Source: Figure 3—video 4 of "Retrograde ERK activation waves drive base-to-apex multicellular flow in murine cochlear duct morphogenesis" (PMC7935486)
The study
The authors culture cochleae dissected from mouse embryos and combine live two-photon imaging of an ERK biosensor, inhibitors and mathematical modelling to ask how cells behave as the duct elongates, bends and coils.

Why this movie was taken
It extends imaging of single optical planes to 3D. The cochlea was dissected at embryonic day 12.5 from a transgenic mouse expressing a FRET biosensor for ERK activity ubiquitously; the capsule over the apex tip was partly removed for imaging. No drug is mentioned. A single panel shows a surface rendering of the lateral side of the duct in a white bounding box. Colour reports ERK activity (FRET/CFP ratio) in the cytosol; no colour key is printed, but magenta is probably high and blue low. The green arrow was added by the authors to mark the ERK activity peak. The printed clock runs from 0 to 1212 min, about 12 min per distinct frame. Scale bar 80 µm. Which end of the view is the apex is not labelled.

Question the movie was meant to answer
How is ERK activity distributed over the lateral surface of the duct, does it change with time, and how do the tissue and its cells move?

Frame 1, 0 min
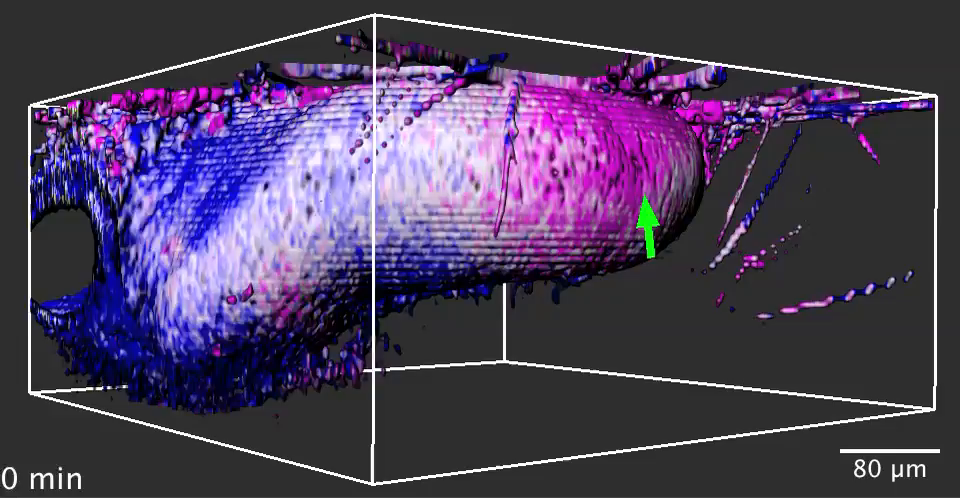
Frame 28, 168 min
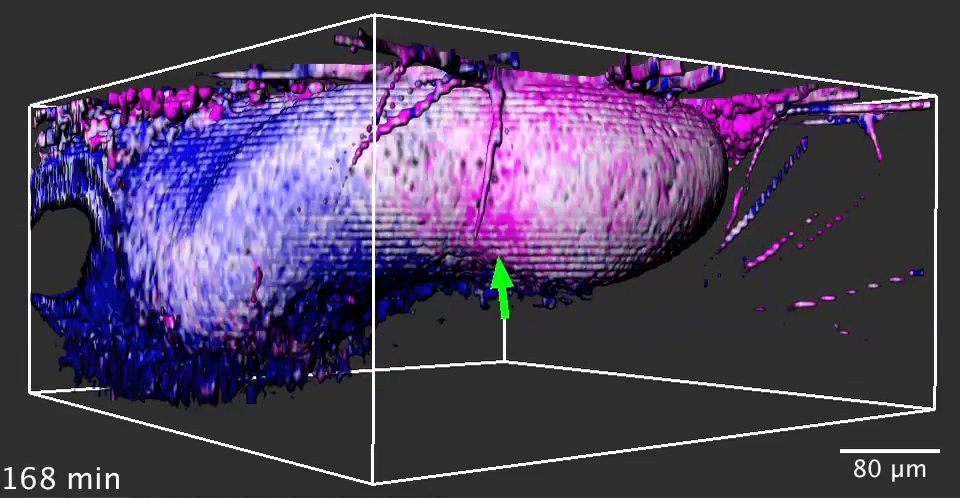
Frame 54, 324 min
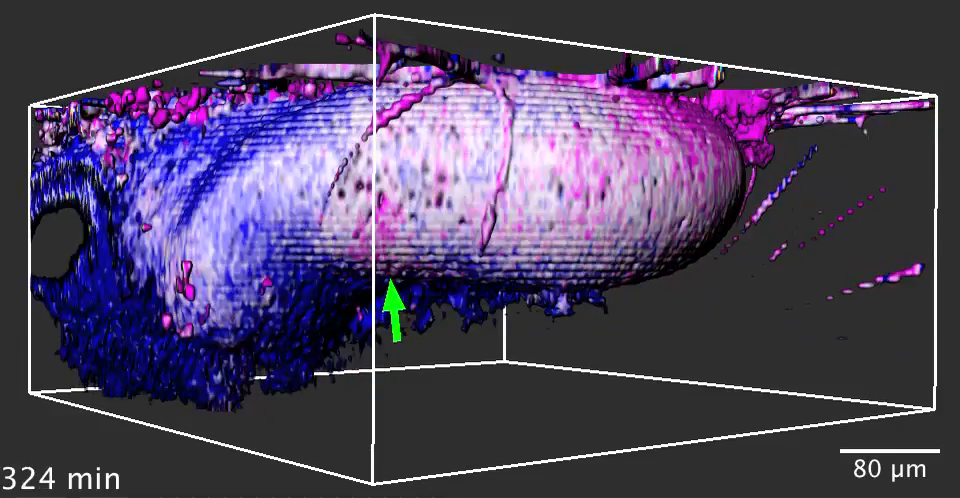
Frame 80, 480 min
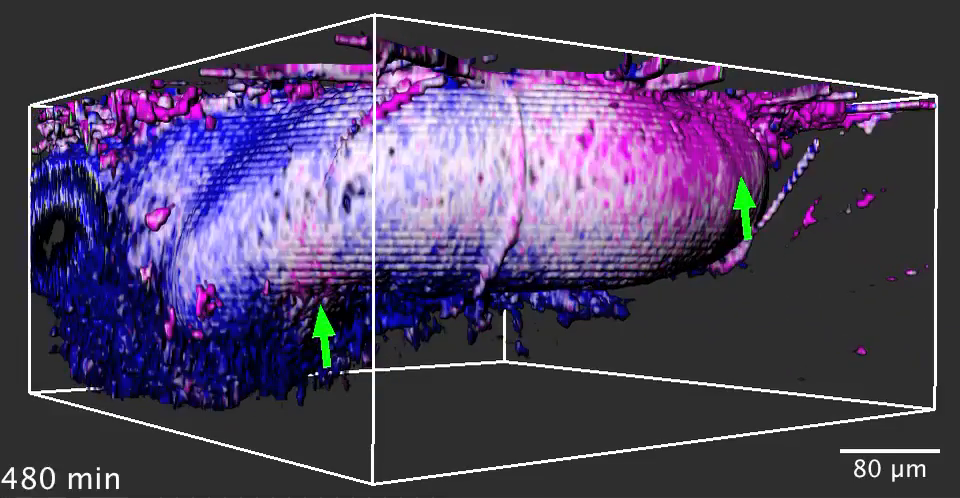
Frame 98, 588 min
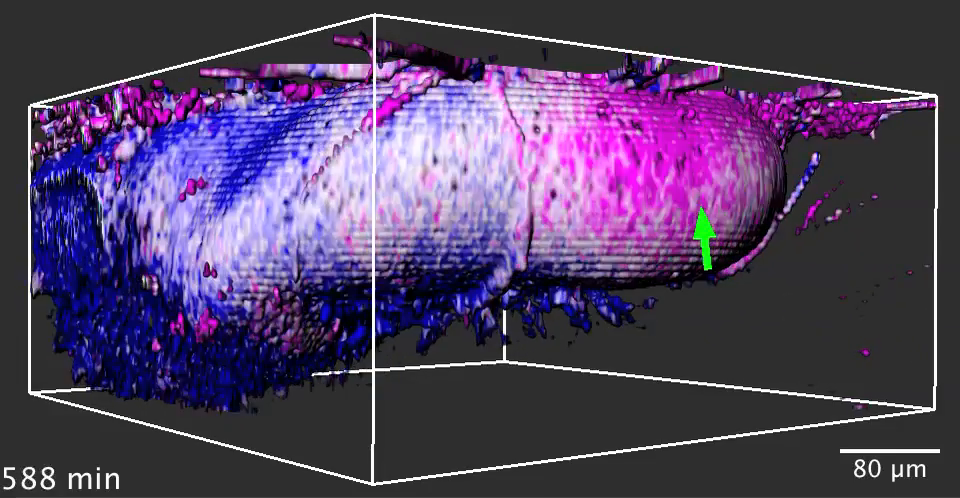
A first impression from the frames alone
ERK activity repeatedly starts at the tip and travels toward the base, with a new wave starting before the old one is gone. Seen: a high FRET/CFP zone moves from near the tip past mid-duct (0-480 min). A second builds at the tip from about 324 min, is marked from 420 min and crosses mid-duct at about 860-900 min. A third zone builds on the upper tip from about 860 min and spreads baseward by 1212 min. Cells left behind fall to intermediate activity. Inference: the tip acts as a pacemaker, with activation relayed between cells, negative feedback and a recovery time of roughly 9 h. A fixed gradient of ligand or cell identity cannot explain this alone. The background gives no expectation of a repeating tip source.

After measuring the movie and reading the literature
Signalling waves sweep back from the cochlea's tip
In one cultured mouse cochlea two strong bands of ERK activity, about eleven hours apart, and the start of a third run from near the upper side of the growing tip toward the base, which is what the source paper itself reports.

No movie here cuts or locally inhibits the tip, so the idea that the tip is a pacemaker is untested. What is seen is simpler. In one cultured cochlea, two complete bands of ERK activity, and the start of a third, move from the apex toward the base while the tip grows the other way.

I turned the movie's colours into a shading-independent index and plotted it along the duct. The first band passes x=460 at 216 min and the second at 912 min. The swing is more than twice that of time-shuffled frames. The third rise, after about 960 min, is cut off by the end of the movie and the edge of the imaged volume. The observation is confirmed.

The proposed 9 h recovery does not hold. The single interval measured is about 670-720 min, and the paper's sample #2 shows roughly 410 min (read from its kymograph). The origin is better described as roof-apical than as the very tip. The second wave's half-rise near the apex runs from 264 min on the roof side to 516 min toward the floor, and its crest descends as it travels. This evidence is partial: peak times show no such lag, the third wave does not show it, and the roof band also dips.

Other specimens support direction more than repetition. Video 2 shows both waves but is the same specimen. The pre-blebbistatin explant has one baseward wave. The pre-cyclopamine explant has weak baseward bands, which I count as suggestive only.

All of this is the paper's central claim. Title, abstract and Results describe retrograde helical wave trains, apical roof activity and a shift from apex-roof to base-floor in this movie. Figure 3E, K and L and Figure 3-figure supplement 1D plot it. The author's review repeats it. The authors infer mechanochemical feedback, since strain leads ERK by 24 min and a model gives wave trains. The first reader's relay with feedback agrees in outline, though the model's period (about 190 min, read from Figure 4H) is far shorter than the interval here.

One thing is left over. A weak band without an arrow runs from x=420 at 516 min to x=300 at 708 min. It is present in 6-8 of 12 rows at x=340-420 and almost absent closer to the tip. Video 2's section shows it too, and the paper's plots contain it unmarked. Whether it starts partway along the duct cannot be settled from one specimen. As submitted, the finding is already in the source.

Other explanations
- Timed ligand release read out passively. For: the roof-apical side stays high. Against: narrow crests travel more than 150 µm with the trough refilling behind. About 0.15; not excluded by imaging alone.
- Phase wave of autonomous oscillators. For: repeats. Against: strain precedes ERK; blebbistatin changes ERK at once, but raises it everywhere, so it is not a clean block. About 0.15.
- Advection of hot cells. Excluded: waves run opposite to tip growth, printed cell flow and printed cell tracks.
- Bleaching, focus, rendering or surface debris. Excluded for the two main waves: non-monotonic ratio signal, and the same crests in the 2D section.
- Fixed gradient. Excluded: a fixed place rises and falls more than once.
- Weak middle band as a fibre crossing the surface. Unlikely: the floor-plane section shows it at angle 150 at 576, 160 at 672 and 170 at 744 min.

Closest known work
- PMC7935486 (source; opened). Same finding, same movie. Differs from the first reader: roof-apex origin, mechanochemical relay, no 9 h recovery. Left as new: at most the unremarked weak middle band.
- PMC8883488 (author review; opened in passages). Says the waves 'propagated multiple times from the ductal tip of the roof-apex to the floor-base'. It also describes repeated ERK waves from a central source in zebrafish scales.
- PMC12395394 (excitable tissue dynamics by mechanical feedback; abstract only). General theory.
- PMC8548211 (EGFR ligands in ERK waves; abstract only). Cultured cells, ligand relay.

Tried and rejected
- Video 2 as an independent replicate: rejected; the Fig 3K legend ties it to this movie by corner and timescale.
- Video 3 edge kymograph: striped by capsule tissue. A deeper fixed window was then run; it gave basalward bands at low amplitude.
- Post-blebbistatin frames: colour saturates from the first drug frame, so they cannot test waves.
- Half-rise at x 700-750, floor-side rows: unreliable because the tip has not yet grown into that window.
- 'Every eleven hours' from my first draft: withdrawn, since there is one interval here and sample #2 shows about 410 min.
- 'Roof onset precedes floor in every wave': withdrawn; seen in wave 2 only.
- Fourier period: not attempted, fewer than two full cycles.

